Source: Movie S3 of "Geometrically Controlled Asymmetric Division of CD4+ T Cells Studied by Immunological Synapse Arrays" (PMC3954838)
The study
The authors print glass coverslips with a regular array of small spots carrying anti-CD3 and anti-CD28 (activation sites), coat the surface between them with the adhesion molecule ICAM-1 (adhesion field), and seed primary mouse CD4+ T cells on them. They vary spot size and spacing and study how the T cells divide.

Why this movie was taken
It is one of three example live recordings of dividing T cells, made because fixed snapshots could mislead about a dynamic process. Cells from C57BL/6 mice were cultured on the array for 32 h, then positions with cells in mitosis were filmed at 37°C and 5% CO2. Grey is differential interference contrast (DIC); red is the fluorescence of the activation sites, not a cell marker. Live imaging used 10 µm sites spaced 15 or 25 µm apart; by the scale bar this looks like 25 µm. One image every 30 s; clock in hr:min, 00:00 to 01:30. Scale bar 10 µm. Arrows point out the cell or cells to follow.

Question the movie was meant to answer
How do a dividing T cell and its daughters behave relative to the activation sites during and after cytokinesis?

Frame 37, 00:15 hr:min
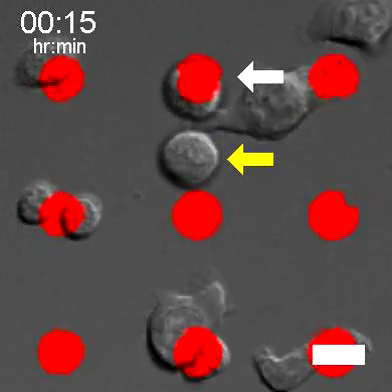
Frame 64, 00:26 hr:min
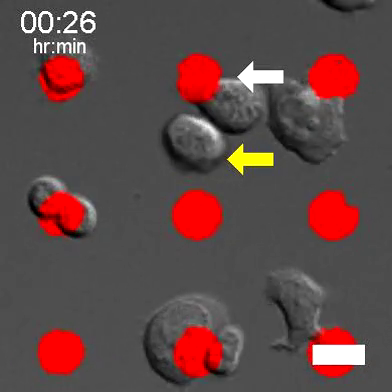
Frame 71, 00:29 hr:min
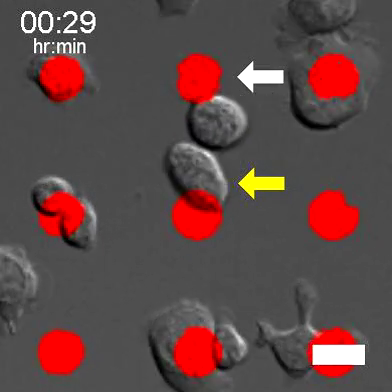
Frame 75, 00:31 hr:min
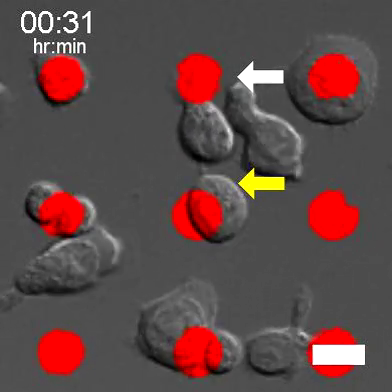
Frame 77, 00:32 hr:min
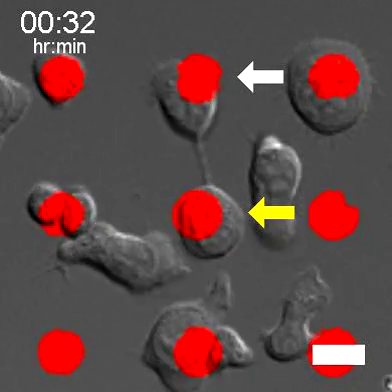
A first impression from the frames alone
Daughters stay linked for about an hour while both crawl and respread, and the link is lost as they approach. Frames show: a strand is present when the daughters first part. It is plain at 00:32, reaches about 15 µm near 00:49, is still continuous with a bead near 01:02, is a faint thread across a short gap at 01:04, and is absent by 01:05-01:06. It survives the longest stretch and a crowding T cell, then goes when the gap is small. Known: in HeLa cells bridge tension delays abscission and slack promotes it. Inference: pulling by two cells held on separate activation sites might prolong a midbody bridge, so site spacing would set how long sisters stay connected. DIC does not identify the strand, and weakening by earlier pulling is possible.

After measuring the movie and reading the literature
Sister T cells stay tethered for an hour
In one of three filmed divisions, two sister T cells on neighbouring activation spots stayed joined by a thin thread for almost an hour while both crawled; in the other two the thread lasted about half as long, and in one of those it vanished while fully stretched.

Of three filmed T-cell divisions, all three show a thin strand between sisters, and one keeps it for about an hour. What causes that long life cannot be tested here: there is one division per pattern, no midbody marker and no force measurement.

In the main movie the furrow closes at 5-6 min. A faint thread crosses the first gap at 16-20 min, is lost to view while the daughters touch, and is plain from 31.5 min. As the daughters crawl, the gap it spans varies between about 5 and 15.5 µm, with the maximum at 49 min. Other cells or daughter contact hide it for much of 39.0-41.5 and 53.5-60.5 min, and it is clear again afterwards. Duplicated frames do not distort the clock.

The end differs from the first reading. Mid-gap contrast falls between 63.0 and 63.5 min, with a residue to about 65 min and background at 65.5 min. The gap when it faded was about 7-9 µm, longer than the 4.9 µm it survived at 46 min. The very short gap at 64-65 min arises mainly because the lower daughter then pushes out a protrusion. Against this reading, the gap had narrowed from 15.5 µm at 49 min and 10.8 µm at 61 min, so some slackening before loss is not excluded.

The other movies do not support tension as a preserver. In Movie S2 the link is gone within 30 s while stretched, about 27 min after furrowing. One event gives no frequency, but it shows stretch does not guarantee persistence. In Movie S1 the link lasts about 31-34 min; its end is hidden after the daughters come close again, so it could fit either view.

The simplest account is a normal midbody bridge, drawn out by motile daughters and ended by abscission or rupture at a variable time; its identity is inferred. The source paper pictures such strands in Figs 4A and 5A without discussing them; Figs 1-3 were not opened. The mechanical idea is established in the nearest paper opened, PMC9730121: HeLa daughters free to move further apart delay abscission. Fibroblasts can also break a bridge by pulling (PMC5823655).

What is left is modest: a timed description of three T-cell links, with the one both-anchored pair lasting about twice as long as the two others. The authors' remaining recordings, at two spacings and roughly 15 dividing cells per experiment, could test whether anchoring matters.

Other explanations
1. Tension delays abscission and slack permits it (first reader), about 15% as the cause of the long life. FOR: the longest link (1 of 3) is the one with both sisters on separate sites; known in HeLa cells; the gap had fallen somewhat before loss in the main movie; S1's link was last seen after its daughters came close again. AGAINST: S2's link vanished while stretched; shorter gaps (4.9 and 5.5 µm) earlier did not end the main link. Tension was not measured.
2. Mechanical rupture: about 60% for Movie S2 (abrupt, stretched, both tips separated), about 25% for the main movie (no clear snap-back; residue for 1.5-2 min). Active scission while stretched also fits.
3. Retraction fibre or nanotube re-formed after contact at 22-30.5 min: about 15%. FOR: the thread cannot be followed through contact. AGAINST: present before contact and between facing poles afterwards.
4. Focus artefact for the disappearance: about 10%. FOR: a fade at 50.5-52 min recovered. AGAINST: no recovery seen after 65.5 min.

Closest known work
Nearest: PMC9730121 (opened; passages read), review of abscission mechanics. It reports that in HeLa cells on fibronectin micropatterns, the further daughters can move apart the more abscission is delayed (Lafaurie-Janvore 2013, itself not opened), and that some fibroblasts may separate by rupture when migrating apart. Same: the tension idea and the geometry control. Differs: other cell types, with markers and forces.
PMC5823655 (opened; passages read): human fibroblasts after suspension rupture a midbody-less bridge by migration traction. Same: pulling ends the link, as Movie S2 resembles. Differs: cell type and pretreatment.
PMC3909275 (not opened; abstract seen): septin-dependent bridge elongation.
PMC3954838 (source, opened): strand shown, not analysed.
Left as new: only a timed description of the link in three mouse CD4+ T-cell divisions. Searches for T-cell or lymphocyte bridge lifetime found no direct match, in open papers by title and abstract only.

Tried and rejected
Clock artefact: every 6th frame is duplicated, but the burned-in clock agrees with unique frames. Focus: fits the fade at 50.5-52 min, not the permanent loss. Automatic gap segmentation fails when another cell or a daughter fills the corridor (39.0-41.5, 53.5-60.5 min), and values at 36.5-38.0 min are affected by a neighbour; its rows at 63.5-65 min include a stub or protrusion, so those were checked by eye. The off-strand control corridor is contaminated at frames 152-153 and was not used there. S1's end cannot be timed exactly because the strand runs under the red overlay and the cells overlap. Strand length in S1 and S2 was judged by eye, not measured.

